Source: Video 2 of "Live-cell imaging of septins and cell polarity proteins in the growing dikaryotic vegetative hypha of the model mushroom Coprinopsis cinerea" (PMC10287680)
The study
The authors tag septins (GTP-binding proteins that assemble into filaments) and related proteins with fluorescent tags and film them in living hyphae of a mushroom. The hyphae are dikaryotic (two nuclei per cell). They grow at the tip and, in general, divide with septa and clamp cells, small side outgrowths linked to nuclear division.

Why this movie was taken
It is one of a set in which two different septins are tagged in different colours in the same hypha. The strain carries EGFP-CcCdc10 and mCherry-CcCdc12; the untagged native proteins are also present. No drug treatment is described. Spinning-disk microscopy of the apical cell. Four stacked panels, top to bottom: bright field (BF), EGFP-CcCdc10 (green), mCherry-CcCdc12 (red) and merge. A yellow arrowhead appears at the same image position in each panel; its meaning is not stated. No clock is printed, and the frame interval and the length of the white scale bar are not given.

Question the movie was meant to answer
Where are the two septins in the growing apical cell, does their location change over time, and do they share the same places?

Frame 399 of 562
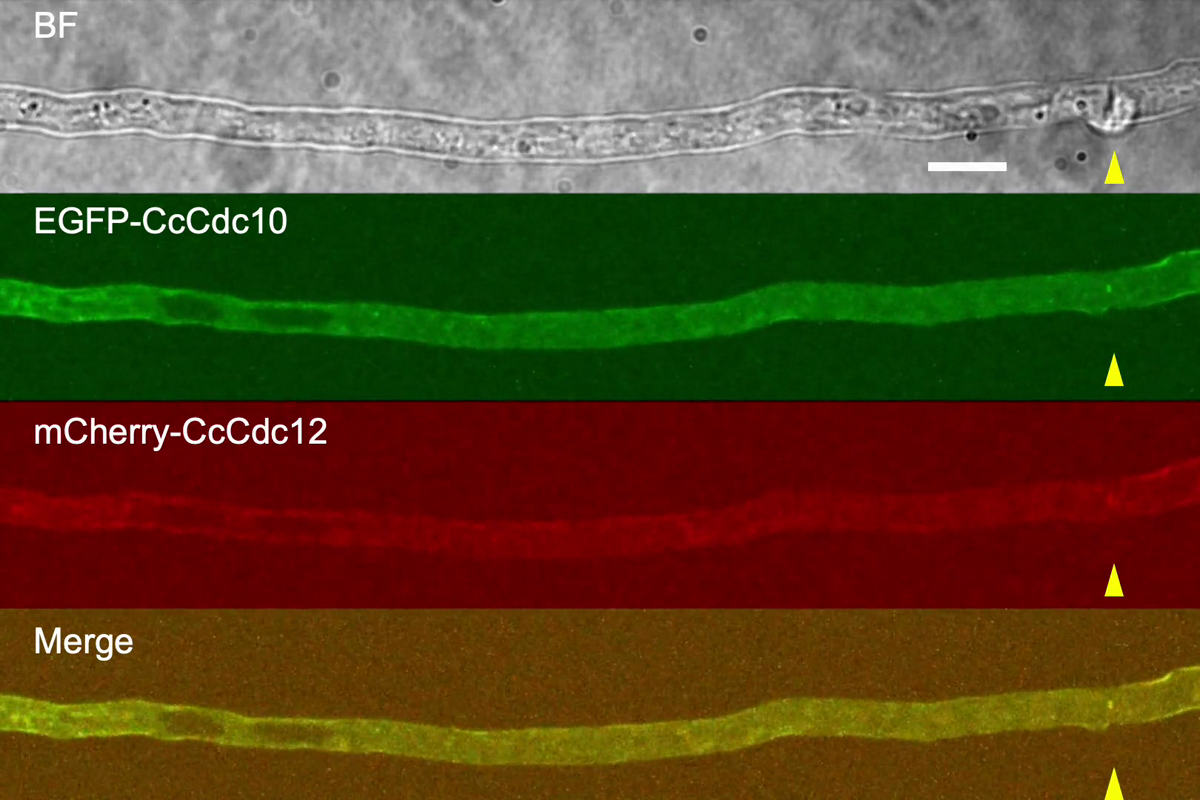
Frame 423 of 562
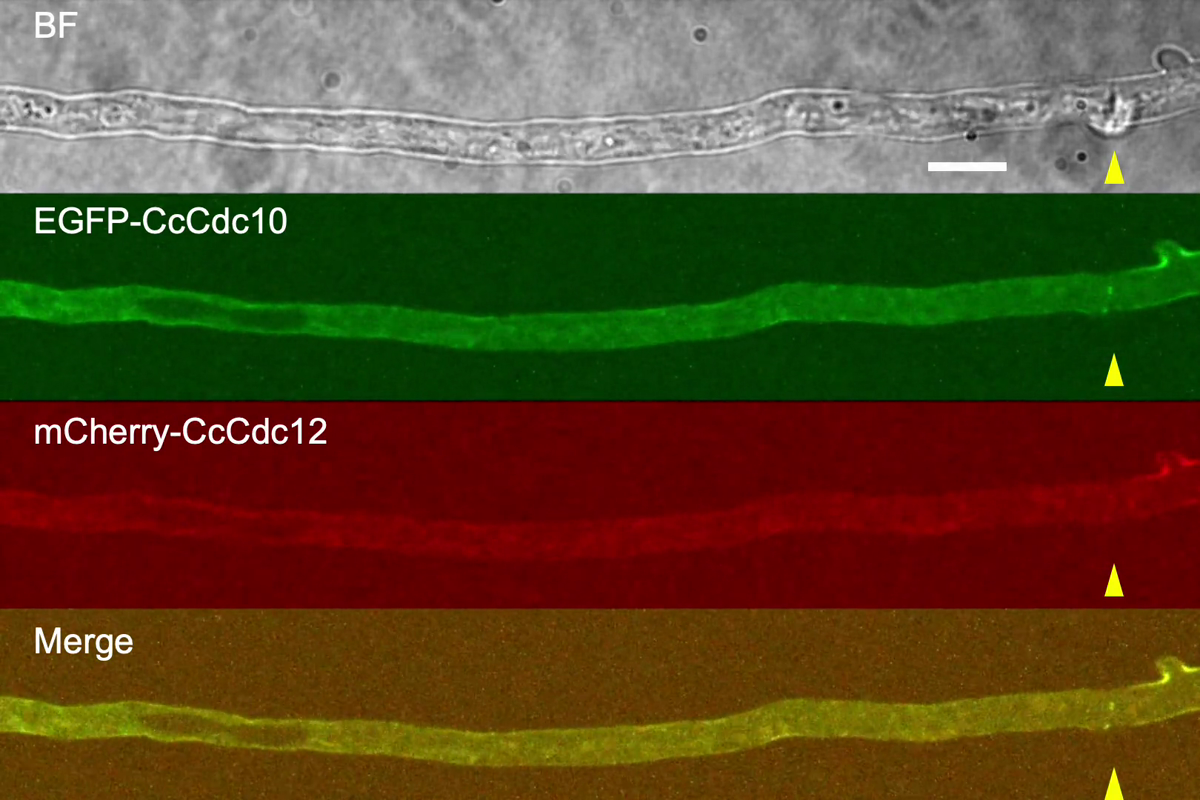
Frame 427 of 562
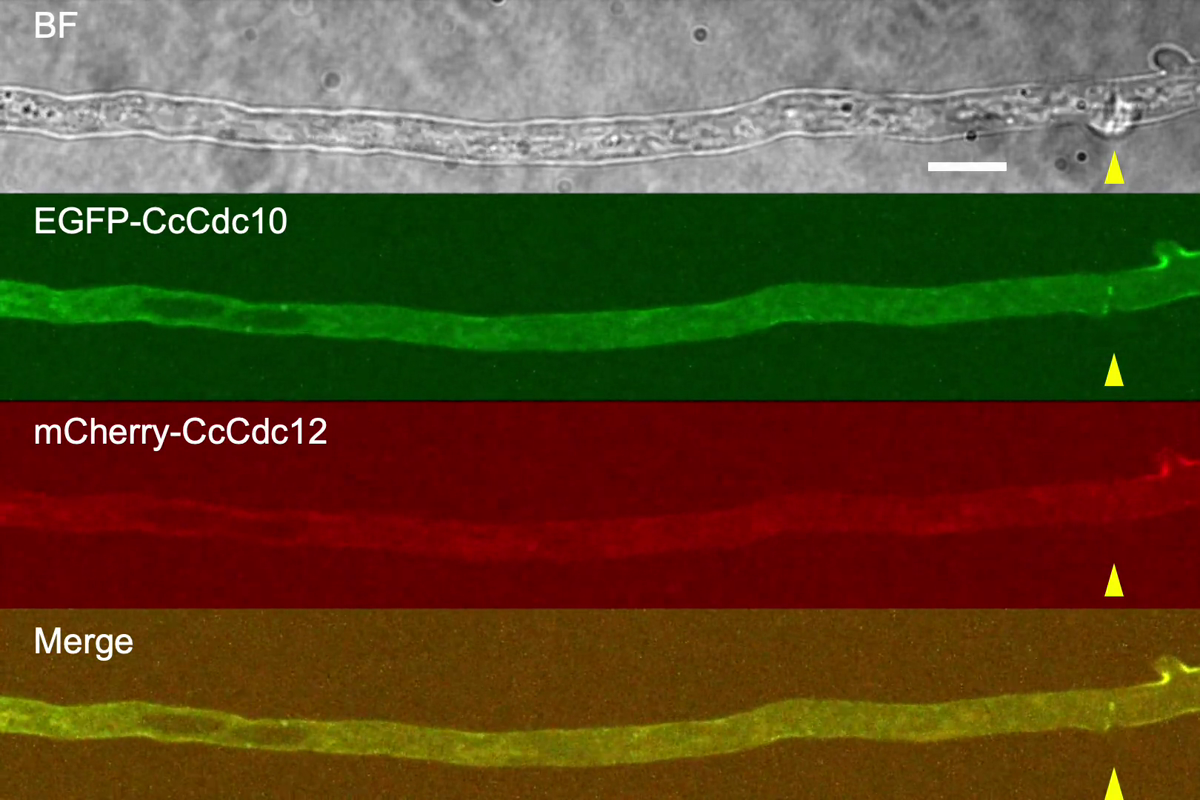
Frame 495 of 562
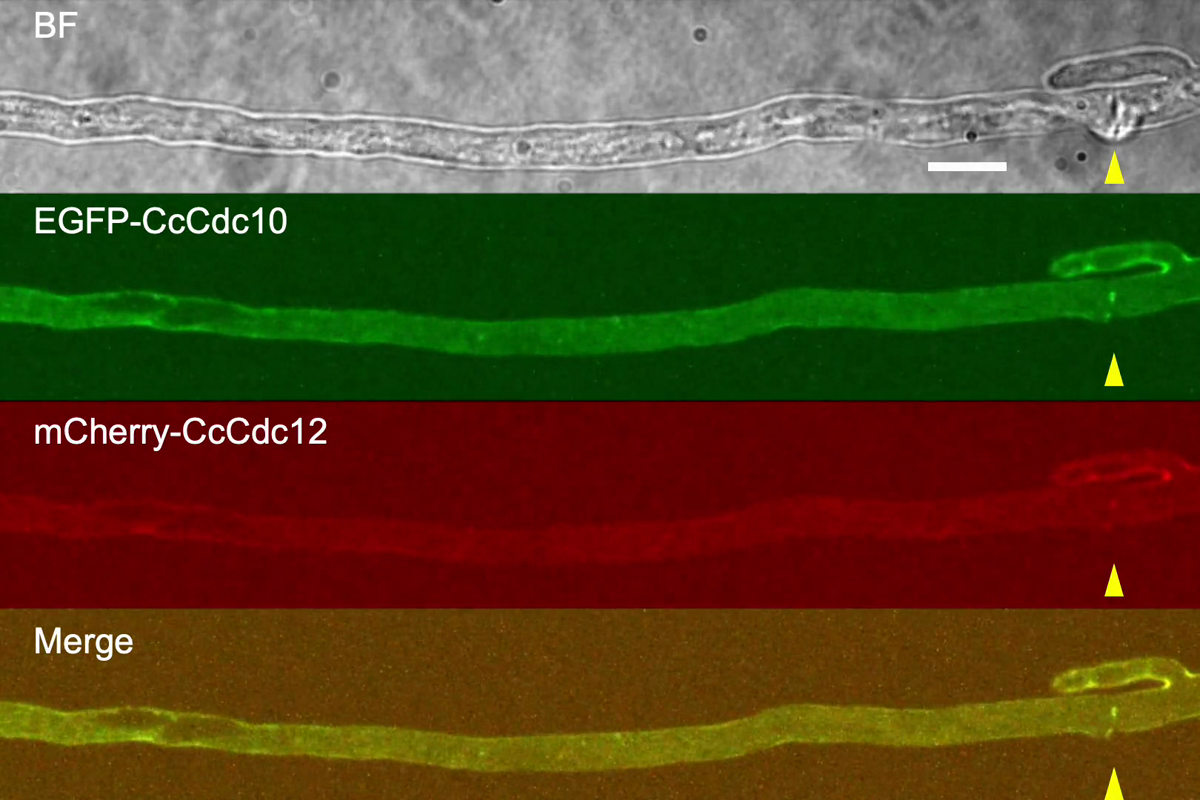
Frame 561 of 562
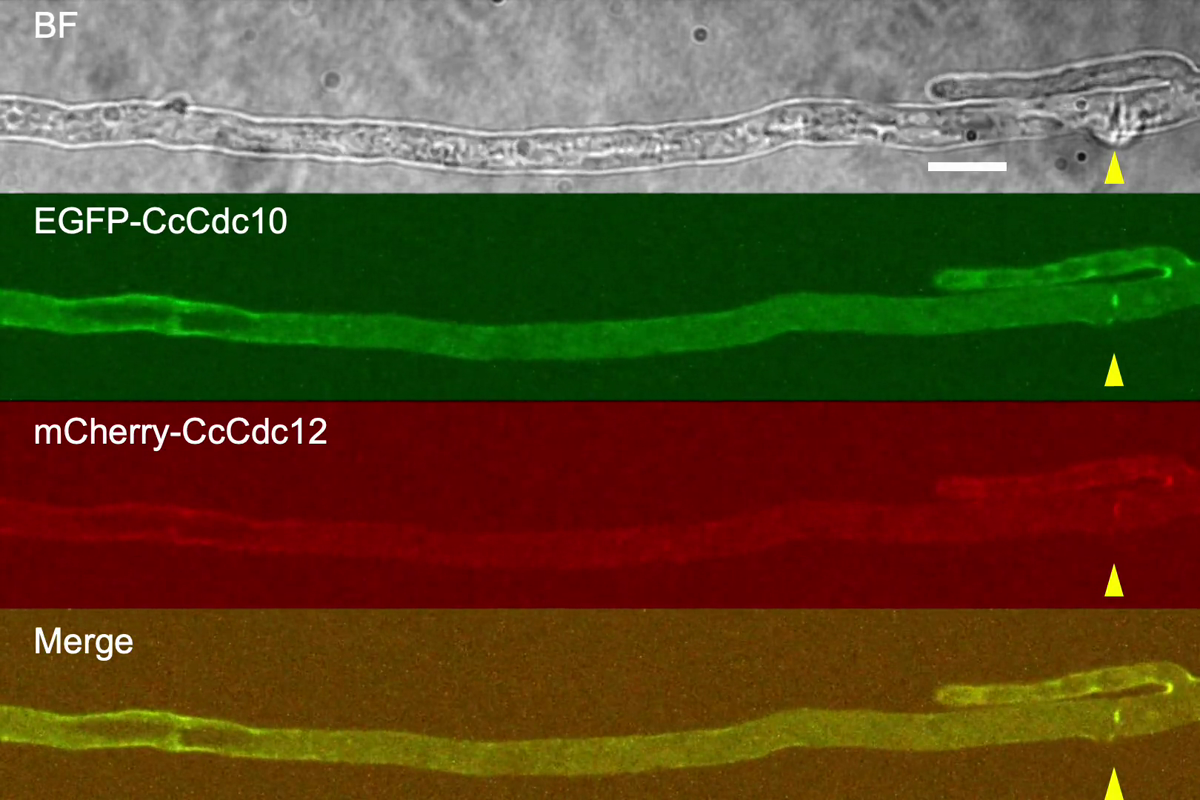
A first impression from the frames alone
Septins return to the septum after the constriction ring has gone. Seen: the septin bar fades to a faint speck by about frame 399. EGFP-CcCdc10 then brightens again from about frame 435 and lengthens into a short bar, with mCherry-CcCdc12 rising relative to its own dim cytoplasm. Because both tags are losing signal overall, bleaching cannot produce a gain, and recruitment is the simplest reading. Inference: the second pool may mark a septal pore, wall thickening or pore-cap assembly, giving septins a post-division role separate from ring closure. A focus shift could add to it.

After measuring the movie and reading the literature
Septins build up again at a finished cross-wall
In one growing mushroom thread, two septin proteins shrink to a faint speck as a new cross-wall closes, then brighten again at its centre over about half an hour; a similar dip and regain was seen at one clamp cross-wall in another film, but not clearly at other main cross-walls.

The test that would settle this, a z-stack through the cross-wall over time, cannot be run on these files, and the focus checks that could be run gave a mixed answer.

When a dikaryotic Coprinopsis hypha divides, septins gather as a ring that narrows as the cross-wall grows inwards. The first reader noticed that the signal fades and later returns. The pixels agree for the one main cross-wall in this movie. The EGFP-CcCdc10 excess falls from 14750 to 2383 near frame 395, then climbs to 7072 about 35 minutes later by the title card's timing. mCherry-CcCdc12 goes from about 1700 to 3552. The green spot lengthens from 7.0 to 10.8 pixels. Neighbouring cytoplasm does not rise, so bleaching or contrast cannot explain it. The green speck never disappears, its rise begins soon after frame 400, and the red signal turns later and less cleanly.

A focus or tilt change remains the serious rival. The hypha slides by about 25 pixels and the bright-field wall changes its look. A second septin spot at the lower wall brightens too, and one wall edge sharpens as the regain begins. Against focus, that edge then blurs again while the septum spot continues to brighten, and cortical septin shows no matching gain.

Repeats are few. Among five other movies, one gives a clear regain: in Movie 3, EGFP-CcCdc11a at a clamp cross-wall goes from 204 to 88 to 149 while cytoplasm dims, and the spot persists. Some of that rise may be cytoplasm refilling the clamp. mCherry-CcCdc3 rises there only briefly. The main cross-wall in the same hypha recovers faintly, and Movie 12, with the same EGFP-CcCdc10, shows no regain by eye at 5-minute sampling. A clear main-wall regain is therefore 1 of 3 that could be judged.

The paper already places septins at the septal pore in the Fig. 4g legend and Fig. 6h,i. Its septum section describes only ring formation and narrowing; its Methods were only keyword-searched. A limited search found no two-step course in a mushroom, with two septin papers read only in part.

Seen: a loss and a regain of two tagged septins at one main cross-wall. Inferred: real recruitment, about 60% likely, perhaps around the pore. Untested: any role in pore or wall maturation.

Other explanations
1. Focus or tilt change of one persistent septin ring (about 0.3). For: lower-wall spot, right-edge sharpness, sliding and bright-field change, as listed above. Against: right-edge sharpness then falls while the septum spot keeps rising; left-edge sharpness stays in 0.19-0.28 with no matching trend; cortex shows no matching gain. The fixed bright-field dot stays sharp but tests only the stage, not the hypha.
2. Bleaching, contrast or normalisation (under 0.03): background and cytoplasm are flat.
3. Stray light from the branch growing alongside (about 0.03): cytoplasm beside the septum does not rise and the signal is compact.
4. Septins released elsewhere, for example at clamp fusion, rebinding a curved membrane. This is a cause within the main reading, not tested. In Movie 3 the regain begins about when the dark clamp interior brightens (frames 321-361); fusion was not timed in the main movie.

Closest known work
PMC10287680 (source, opened): nearest. Same cells, septins drawn at the septal pore after closure. What is left as new is the time course: loss to a speck, then regain.
PMC3653863 (Neurospora septins, opened by keyword only; the only hit was reference-list text, so its septum results are unchecked).
PMC2946335 (Ustilago maydis septins, passages only): septin collars, tip bands and fibres; no return to a finished septum in the passages returned.
PMC4011870, PMC13752868, PMC3963935, PMC2695808: search openings only, not opened. Septin rearrangements at yeast and Aspergillus septa are recalled knowledge, not checked here.

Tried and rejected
Bleaching, display rescaling and repeated frames as causes. Focus tested with wall-edge gradients, cortex, lower-wall spot and a fixed dot: mixed result, not excluded. Bright-field gradient rises from 7.1 to 10.0 but the branch enters its window, so it was not used. The kymograph script failed; an averaged montage replaced it. Second clamp in Movie 3: no usable late main-septum signal. Movie 13: ring fades by 241-261 and signal is present again later, but it merges with peg or clamp signal; not measured. Movie 12, Movie 14 and Movie 1 were looked at by eye only.

